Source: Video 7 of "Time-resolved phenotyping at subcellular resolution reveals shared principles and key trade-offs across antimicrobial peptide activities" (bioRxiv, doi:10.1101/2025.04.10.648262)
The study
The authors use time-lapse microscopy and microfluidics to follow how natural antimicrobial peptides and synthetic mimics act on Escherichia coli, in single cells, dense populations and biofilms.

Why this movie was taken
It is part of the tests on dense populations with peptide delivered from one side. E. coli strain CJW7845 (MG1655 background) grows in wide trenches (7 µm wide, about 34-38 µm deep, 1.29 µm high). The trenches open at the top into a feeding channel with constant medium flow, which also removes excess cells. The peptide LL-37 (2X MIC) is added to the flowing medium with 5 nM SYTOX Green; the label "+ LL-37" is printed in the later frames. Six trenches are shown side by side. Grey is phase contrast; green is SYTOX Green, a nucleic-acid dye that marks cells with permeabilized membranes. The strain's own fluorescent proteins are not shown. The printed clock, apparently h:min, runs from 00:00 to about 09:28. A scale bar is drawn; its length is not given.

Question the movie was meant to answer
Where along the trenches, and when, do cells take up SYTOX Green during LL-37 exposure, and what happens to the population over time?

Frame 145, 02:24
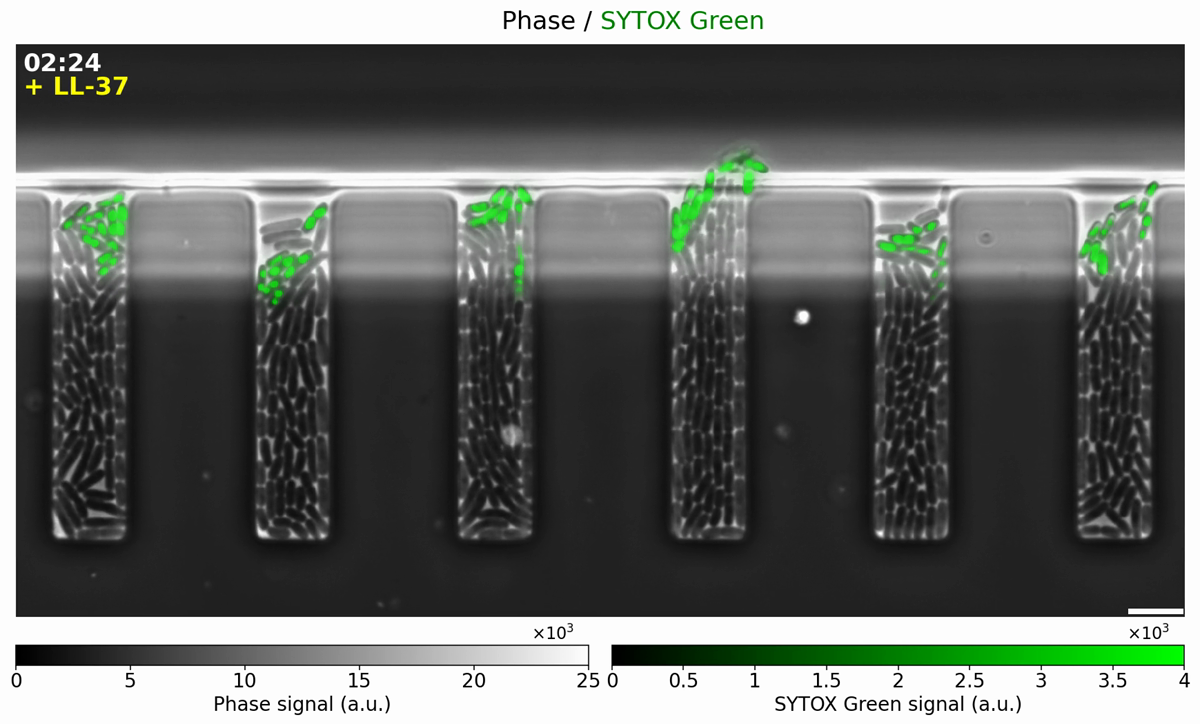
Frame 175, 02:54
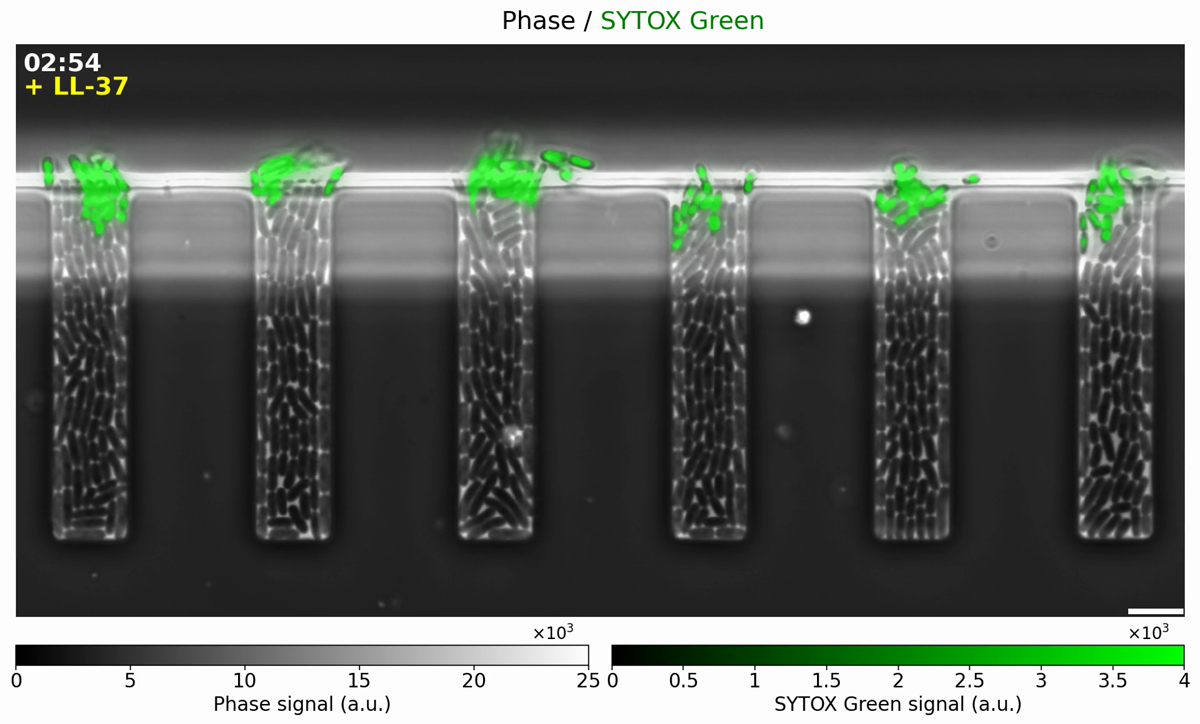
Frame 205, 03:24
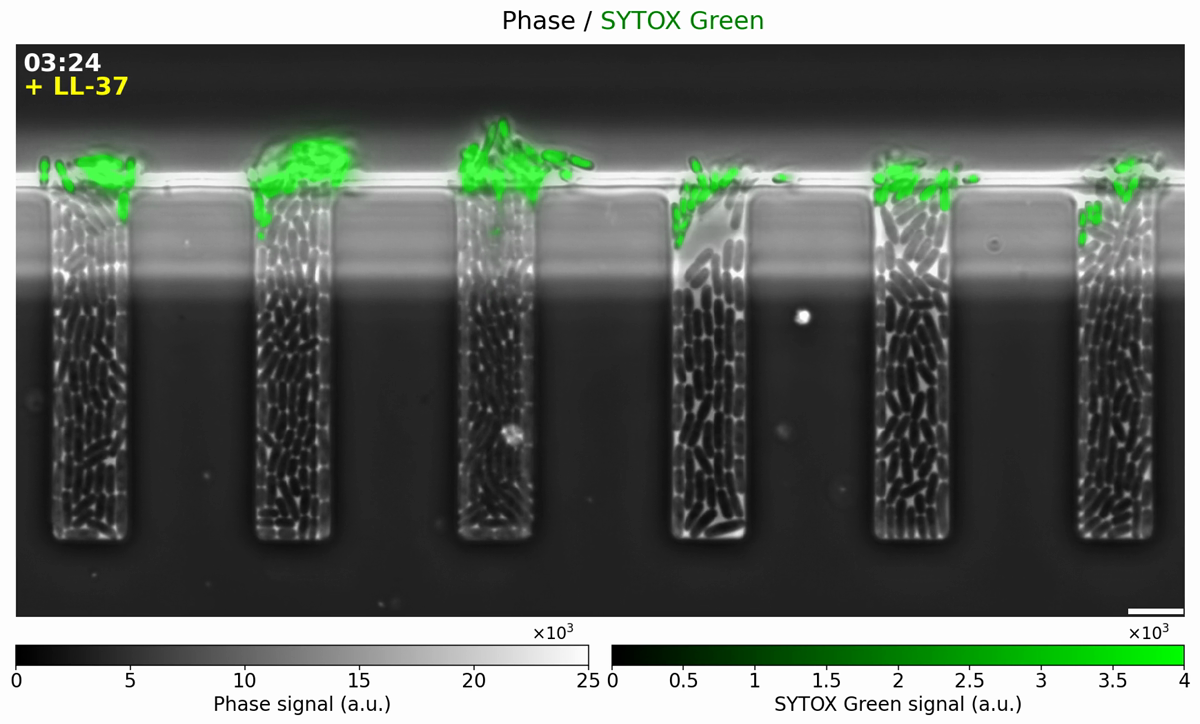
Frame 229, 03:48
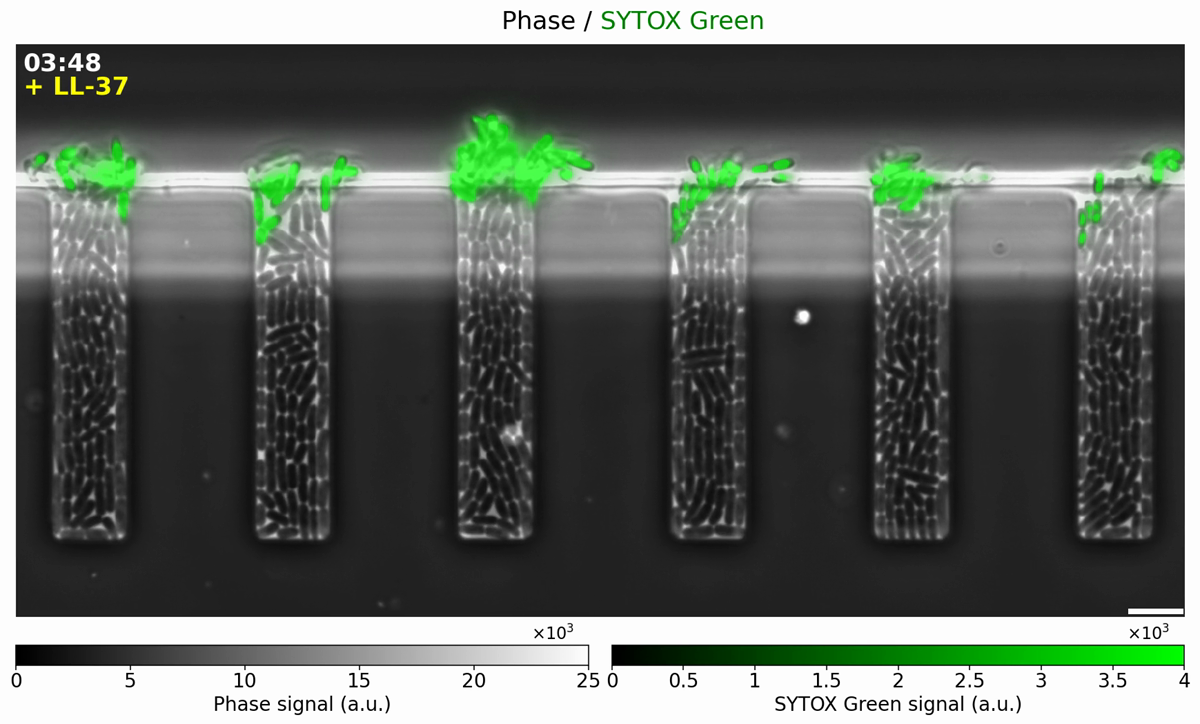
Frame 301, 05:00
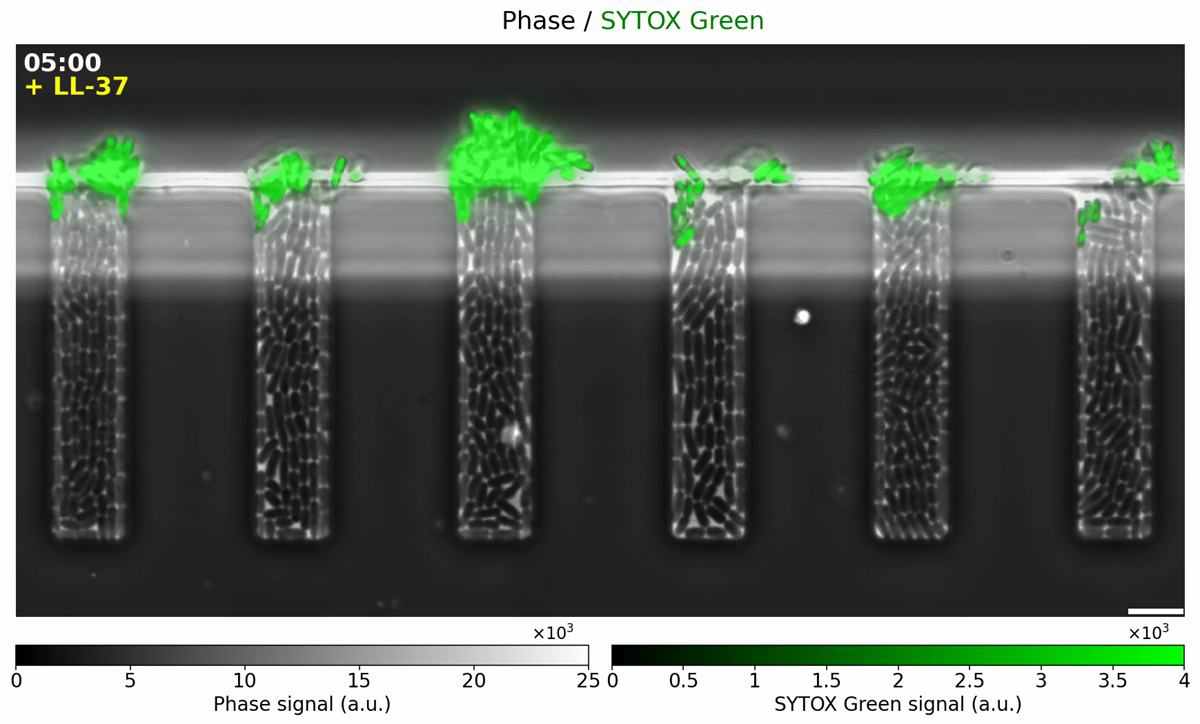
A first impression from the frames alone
Stick-slip population dynamics: slow compaction, then loosening within about a minute. Seen: packed rods whose outlines blur become separated and dark within one or two frames, for example the sixth at 01:59, fifth at 03:11, fourth at 03:22, 08:10 and 09:07, first at 05:48, and third at 08:17. They then repack over about 10-25 minutes. The trenches do not fire together. Inference: growth stores pressure behind a plug that yields at a threshold, like a relaxation oscillator. Growth alone cannot thin a trench in a minute, so cells must leave. The bursts also renew the outermost layer, which may limit how long any rod is exposed to peptide.

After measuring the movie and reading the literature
Bacteria behind dead-cell plugs decompress in sudden bursts
In six LL-37-treated trenches of one movie, growing bacteria trapped behind peptide-killed neighbours were slowly packed tighter and then loosened down the whole trench within a minute or two, in 19 of 33 large bursts without a measurable loss of the dead-cell plug.

What could not be tested comes first: there is no peptide-free full trench, no pressure calibration and no imaging fast enough to see cells leave. One test the first interpretation needed, burst size growing with waiting time, ran and failed (rho 0.12, p=0.28).

When LL-37 flows past E. coli packed in open-topped trenches, cells nearest the channel die and stick together as a SYTOX-positive crust while cells behind keep growing. The first reader saw these populations blur slowly and then clear suddenly. This is real. Local phase contrast becomes a sawtooth after crusts form: 86 sudden rises in six of six trenches, 33 of them large, and no falls of comparable speed. A large rise is mostly over in two minutes and half lost in about 15. It reaches the trench floor. Trench width falls in 32 of 33 large events, though only 19 pass the 5% limit of ordinary fluctuations. Trenches fire independently and the region between them is steady, excluding focus, flow and display steps.

The best reading is growth-induced pressure behind a plug that yields suddenly. Crust area is kept in 19 of 33 large bursts and falls by more than a fifth in 7. In 3 of 12 inspected pairs an open pocket appears beneath a crust that is still there, with dark rods at the open edge; in one of these three, the fifth trench at frame 192, about a third of the crust area also went. Leakage beside the plug is therefore plausible, but an exit was seen in none. Bursts are irregular and have no fixed threshold, so "relaxation oscillator" claims too much, and renewal of the outer layer fits only a minority.

Video 9, also LL-37, shows the sawtooth in both filled trenches. Video 8, with CecA and large crusts, has one large jump against 33; yet six of its seven biggest crust losses came with a small rise in contrast, and its focus jitter is shared between trenches. One movie per peptide cannot separate peptide from run. Video 5 was ambiguous and Video 6 only viewed.

The paper says the LL-37 crust occasionally compresses cells below, which push it out, and plots expulsion in Figs 5C and 5H, so compression and release are partly reported; Fig S8 averages would hide unsynchronised bursts. Pressure read from PDMS walls is established; self-driven jamming is known to me by title and memory only. I judge this a new case of a known kind.

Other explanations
1. Focus, flow-pulse or display change: rejected by flat control and independent trenches. Under 3%.
2. Crust swept off by flow, pressure incidental: about 20%. For: 7 of 33 large jumps lose over 20% of the crust; in Video 8 six of seven losses to 17% or less of the crust came with a rise of +1.1 to +2.5, the same direction. Against: 19 of 33 keep the crust; of 19 listed crust losses in Video 7 only 3 have a mean contrast rise of 3 or more (T2 f206, f408, f519), and T1's crust left about 2 min after loosening began.
3. Any full trench does this without dead cells: not excluded, about 20%. Before peptide the trenches are about two-thirds full, so they are no matched control. Video 8, full and capped, argues against.
4. Lysis or shrinkage of deep cells: rods after jumps are intact and SYTOX-negative. Under 3%.
5. Video 8 lacks jumps because of focus or run differences rather than peptide: open, about 40%. Its trenches share jitter (mean r 0.29). Its widths also drop rarely (4 intervals below -0.5 px per 3 min, against 24), but one movie per peptide cannot separate peptide from run.

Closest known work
Nearest opened: the source preprint 10.1101/2025.04.10.648262 (compression by the crust and its expulsion, qualitative). Left as new: repeated, unsynchronised whole-depth loosening with wall recoil, and crust area kept in 19 of 33 large jumps.
- PMC11809470 (opened): yeast growth-induced pressure read from PDMS wall deformation; same gauge, closed chamber, no bursts in passages read.
- PMC10746221 (opened): compressed E. coli activate Rcs capsule and resist phage; a possible consequence, no bursts in passages read.
- PMC5022770, Self-driven jamming in growing microbial populations: not available; title seen in a reference list. From memory, a lead only: confined yeast jam at outlets and flow out intermittently. If right, the mechanics are known, and a plug of dead cells is the difference.
- PMC9262925 (abstract only): cohesion changes burst and clog statistics of artificial active particles.
- PMC5938360 (abstract only): E. coli confined in PDMS channels become narrower and longer.

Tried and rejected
Synchrony across trenches (chance level). Size against wait, and wait after size (no relation). Crust loss as the general trigger (minority of jumps). Cell-body darkness as a separate gauge (coarse in 8-bit). Empty-area fraction in the upper trench rose only 0.58>0.66 and 0.56>0.66 at two obvious gaps, too insensitive to count lost cells. Cell counts not attempted because compressed rods cannot be segmented. A baseline rate for crust-area change outside bursts was not reported. First memory-heavy script failed.

